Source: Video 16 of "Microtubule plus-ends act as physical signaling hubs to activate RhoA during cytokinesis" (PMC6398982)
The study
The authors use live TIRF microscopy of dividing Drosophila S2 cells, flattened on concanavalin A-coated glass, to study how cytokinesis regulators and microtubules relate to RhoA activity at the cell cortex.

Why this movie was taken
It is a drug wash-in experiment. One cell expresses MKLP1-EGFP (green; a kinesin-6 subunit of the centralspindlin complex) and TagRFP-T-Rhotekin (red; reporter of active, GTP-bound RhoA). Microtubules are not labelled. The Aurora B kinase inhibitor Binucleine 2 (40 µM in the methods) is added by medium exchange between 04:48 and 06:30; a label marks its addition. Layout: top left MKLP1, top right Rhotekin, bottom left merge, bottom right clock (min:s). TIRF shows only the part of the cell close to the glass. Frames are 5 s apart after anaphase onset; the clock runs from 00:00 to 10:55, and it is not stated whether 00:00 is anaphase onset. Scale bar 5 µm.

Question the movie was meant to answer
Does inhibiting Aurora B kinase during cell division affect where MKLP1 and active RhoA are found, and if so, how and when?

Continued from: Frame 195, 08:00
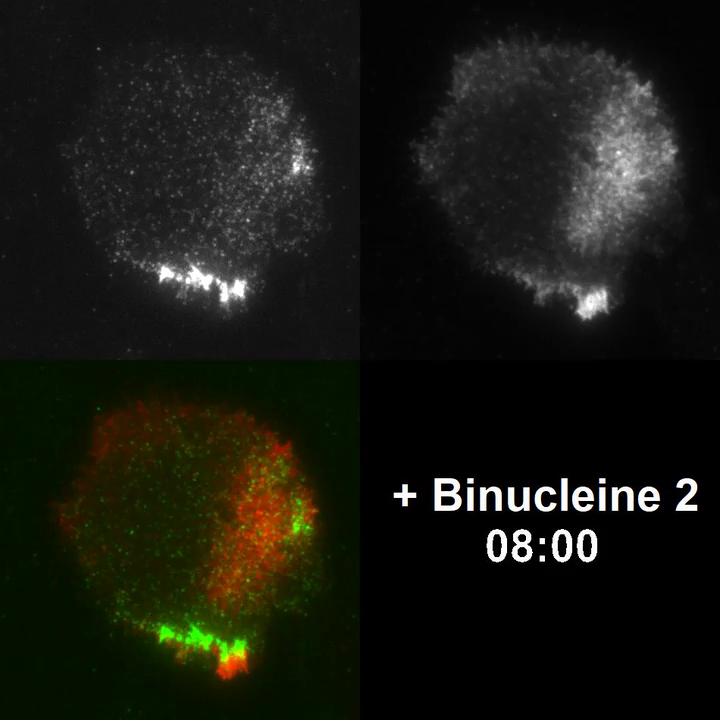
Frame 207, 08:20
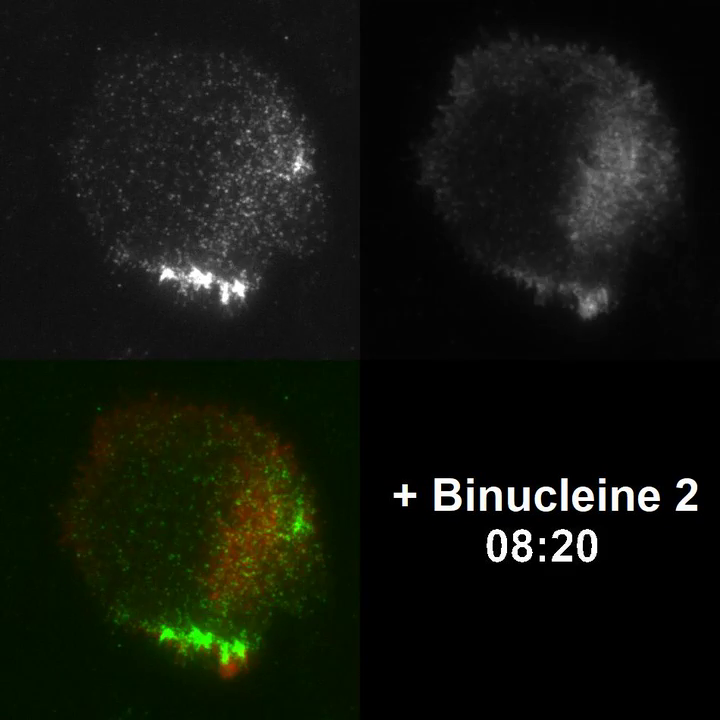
The cell keeps losing focused RhoA activity while its lower-margin centralspindlin stays clustered. In the lobe, Rhotekin declines gradually up to 08:15, and by 08:20 the patch falls from clearly brighter than the interior zone to only a little above it. The three MKLP1 clusters beside it barely change, extending the uncoupling seen since the drug. This fits Aurora B inhibition leaving clustered centralspindlin a poor Pebble activator while GAPs clear RhoA-GTP, although Pebble and GAP activity are not seen here.

Most of the sharper drop at 08:20 is probably an imaging fluctuation, because Rhotekin dims at once by about a third in the interior zone, upper margin and opposite interior, as it did in earlier reversible steps. The lobe falls further, by over 40%, so some of its loss may be real.

The interior zone keeps its position and shape. Its MKLP1 puncta stay about three times brighter in total than on the opposite interior cortex, so RhoA activity persists there alongside dispersed centralspindlin, without large clusters. On the arc, the remaining MKLP1 cluster loosens slightly but survives. No furrow forms.

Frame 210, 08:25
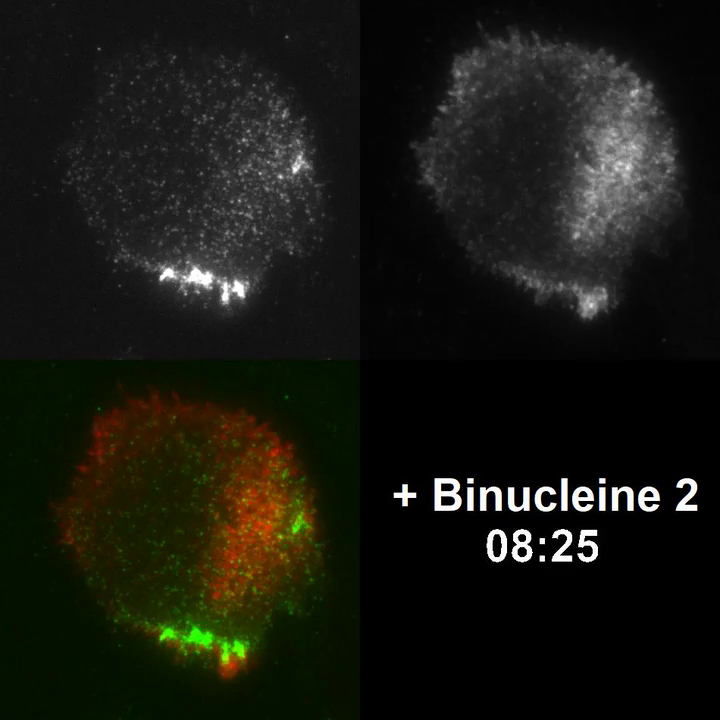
The cell is moving RhoA activity away from the lobe while the rest of its cortex holds or gains. Most of the step is a fluctuation: Rhotekin brightens together in the interior zone, along the upper margin and at the pointed edge, reversing the drop at 08:20, while MKLP1 does not brighten. Pebble would not be expected to activate RhoA across the whole cortex at once.

The comparison with 08:15, before the drop, is more useful. The interior zone and arc return to their earlier level, but the lobe recovers little and ends about a third weaker, and the lower margin stays slightly below where it was. The upper margin and pointed edge, by contrast, end about 30 to 50% above it. Active RhoA is therefore becoming broader and less focused, consistent with continuing loss of output at the clustered margin and reporter or GEF activity spreading elsewhere, although uneven focus could exaggerate the difference.

Along the lower margin, centralspindlin stays uncoupled from RhoA: the three MKLP1 clusters persist beside weak Rhotekin. In the interior zone the two still coincide, with dense MKLP1 puncta under the broad Rhotekin signal. The arc cluster looks slightly smaller, within frame-to-frame variation. No furrow has formed.

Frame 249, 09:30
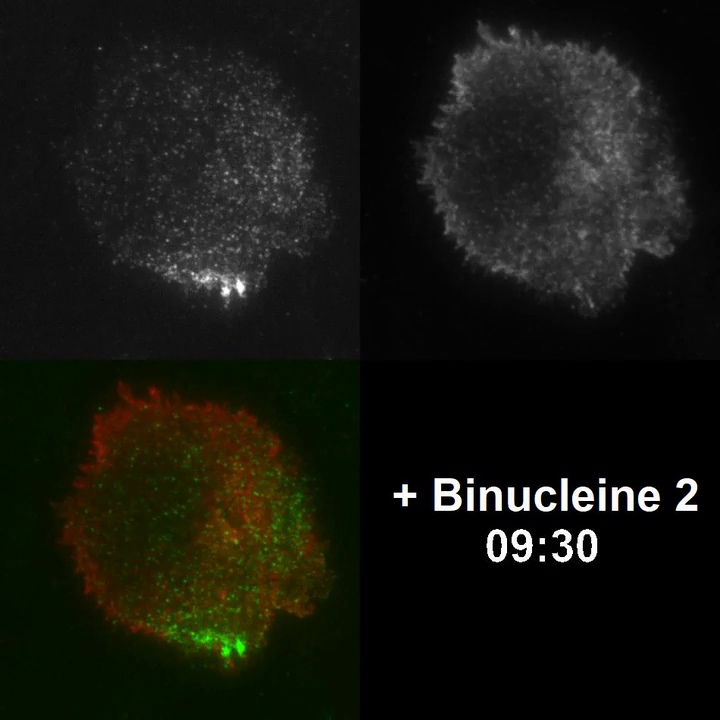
The cell is now dismantling its centralspindlin clusters, well after RhoA activity beside them began to fall. The arc's MKLP1 cluster breaks into puncta by about 09:05. Along the lower margin, the two clusters farther from the lobe shrink from about 08:30 and collapse around 08:50 to 09:00 into a loose band, leaving two small spots near the lobe. MKLP1 puncta persist across the cortex, so clustering is lost more than cortical binding. This order fits Aurora B inhibition first weakening Pebble activation, then cluster maintenance, although falling RhoA could itself destabilise clusters.

Active RhoA is also flattening out: the Rhotekin patch in the lobe dissolves by about 08:55 and the interior zone fades steadily to about half its strength, while the dense MKLP1 puncta beneath it thin more slowly. The rim at the pointed edge and along the upper margin does not fade with them, so bleaching alone is unlikely.

Meanwhile the margin beside the notch regains a little Rhotekin, which makes its outline visible again. MKLP1 puncta show that this margin was already in place, so the change reports a return of low RhoA activity more than protrusion, and no furrow is ingressing.

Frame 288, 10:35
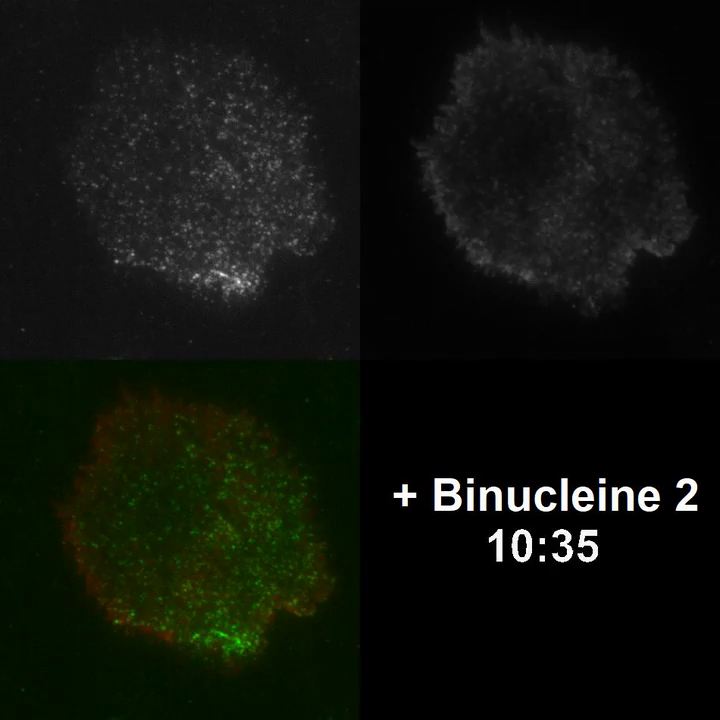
The cell is losing its last large centralspindlin clusters and is left without a focused RhoA zone. The two MKLP1 spots near the lobe dwindle steadily, are still distinct at about 10:00, and by 10:35 have broken into a loose patch of puncta with a short line that may be centralspindlin on a microtubule. Puncta still cover the cortex, more evenly than before because their excess in the interior zone has shrunk, so Aurora B inhibition appears to cost clustering more than cortical binding, possibly because active kinase no longer supports oligomerisation.

Active RhoA flattens too: the interior Rhotekin zone fades progressively through 10:20. The rim at the pointed edge rises slightly instead, and a short stretch of lower margin beside the remaining MKLP1 patch keeps a faint rim with no lasting gain. Low RhoA activity thus persists at the margin without matching centralspindlin clusters. The sharp drop in Rhotekin at 10:35, by a third to a half everywhere, is probably another imaging fluctuation.

No furrow ingresses. RhoA focus at the margin thus fell before clusters dispersed, although mitotic exit or normal remodelling could contribute without an untreated control.

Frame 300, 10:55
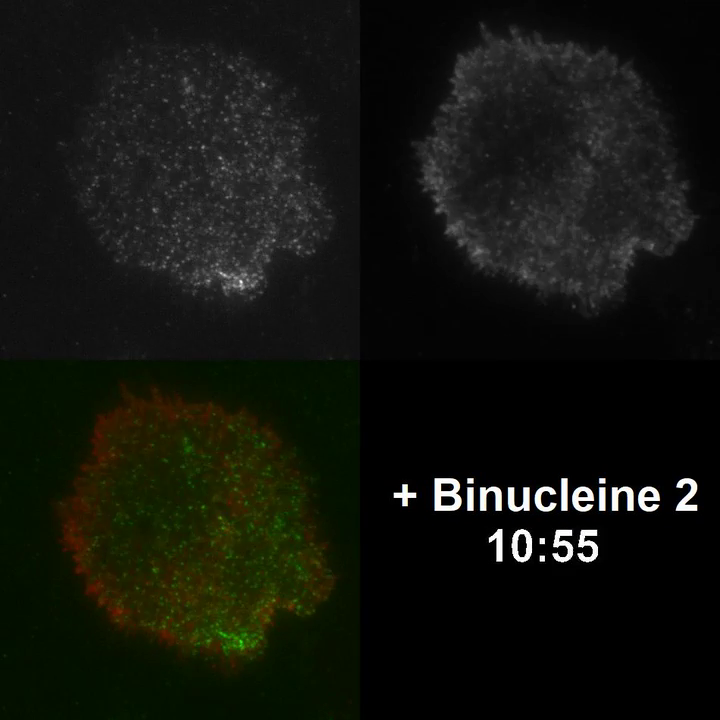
The cell ends the movie with RhoA activity spread broadly and weakly around its margin, and no contractile zone. Rhotekin rises in one step across the whole cell at 10:40, which supports reading the 10:35 drop as an imaging fluctuation. Afterwards the rim is fairly continuous, somewhat stronger toward the pointed edge, with only a faint interior zone, so nothing suggests renewed focusing.

Centralspindlin keeps one loose MKLP1 patch near the lobe, which shrinks slightly and has no matching Rhotekin peak. Elsewhere puncta cover the cortex as they did at the start, but dimmer and sparser, partly perhaps from bleaching. A row of them in the upper interior at 10:50, perhaps on a microtubule, has shortened by 10:55.

In this cell, then, focused marginal RhoA became weak by about two minutes after the first frame with drug, at most three and a half minutes after addition; large clusters dispersed later, and the interior zone faded last among the RhoA sites. This suggests Aurora B is needed to maintain both RhoA focus and clustering, although one cell without a control cannot exclude mitotic exit. No furrow ever ingressed.

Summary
A dividing cell places its contractile ring by confining active RhoA to the equatorial cortex. Centralspindlin, which contains MKLP1, is thought to promote this through the GEF Pebble, while GAPs clear RhoA elsewhere. At 00:00 MKLP1 was scattered puncta and Rhotekin was diffuse. Active RhoA then built up at the margin, first as two arcs (01:13) and by 02:33 as a broad ring, with only one or two MKLP1 spots on it. From 02:53 to 04:48 centralspindlin clustered along the arc and the lower margin, and RhoA began fading between them. By 06:30, the first frame after Binucleine 2, two margins, probably opposite sides of the equator, held large MKLP1 clusters and intense Rhotekin. Rhotekin at both fell from 06:50, while an interior zone between them strengthened until about 07:15, together with denser MKLP1 puncta. The arc's clusters loosened by 08:00; the lower-margin clusters shrank by about a quarter by then, collapsed from 08:50 and dispersed by 10:35. The interior zone faded from about 08:45. At 10:55 weak RhoA activity surrounded the cell. No clear furrow ever formed.

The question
The movie answers yes, with limits. After Aurora B inhibition, both active RhoA and centralspindlin lost their focused positions at the margin, on different timescales. Rhotekin at the two margins declined by 06:50 and was weak by 08:00 to 08:20, at most 3.5 min after addition, while bright MKLP1 clusters remained on the lower margin. Those dispersed mainly between 08:50 and 10:35, leaving puncta and one loose patch. The interior zone kept both markers longer. The frames at 06:30, 08:20 and 10:55 show this sequence. It suggests Aurora B maintains RhoA focus and centralspindlin clustering at the margin, more than centralspindlin's cortical binding. Other Binucleine 2 cells of the study agree: marginal MKLP1 clusters, or marginal Rhotekin, are lost while a central zone outlasts them. In a cell given a Polo inhibitor by the same kind of medium exchange, Rhotekin fell but MKLP1 clusters lasted over five minutes, so neither the exchange nor RhoA loss need disperse them. One cell without a solvent control still cannot exclude mitotic exit or some bleaching, and 04:48 to 06:30 is unseen.

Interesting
1. Active RhoA ringed the margin before centralspindlin clustered (01:13 to 02:33). Dispersed centralspindlin or another Pebble input could start it, with clusters focusing it later. The order is clear in this cell; the cause is not. Test: deplete MKLP1 or Pebble and image Rhotekin from anaphase onset.

2. An interior Rhotekin zone between the two margins grew after the drug, matched by MKLP1 puncta about three times the signal of the opposite interior cortex, then both declined. It is probably the equatorial cortex near the midzone, where RhoA may depend less on Aurora B or lose it more slowly; reporter released from the rim, or closer contact with the glass, could add to it. In an untreated cell of the study Rhotekin also appears at the margin first and across the middle later, so its growth may be normal. Test: add a membrane marker, label microtubules and Pebble, and compare with solvent-treated cells.

3. The arc's clusters loosened before those on the lower margin. Larger clusters may resist dissolution, or local microtubules may stabilise them. Confidence is low, with one cell. Test: label microtubules, measure MKLP1 turnover by FRAP, and compare cluster size with lifetime across many drug-treated cells.

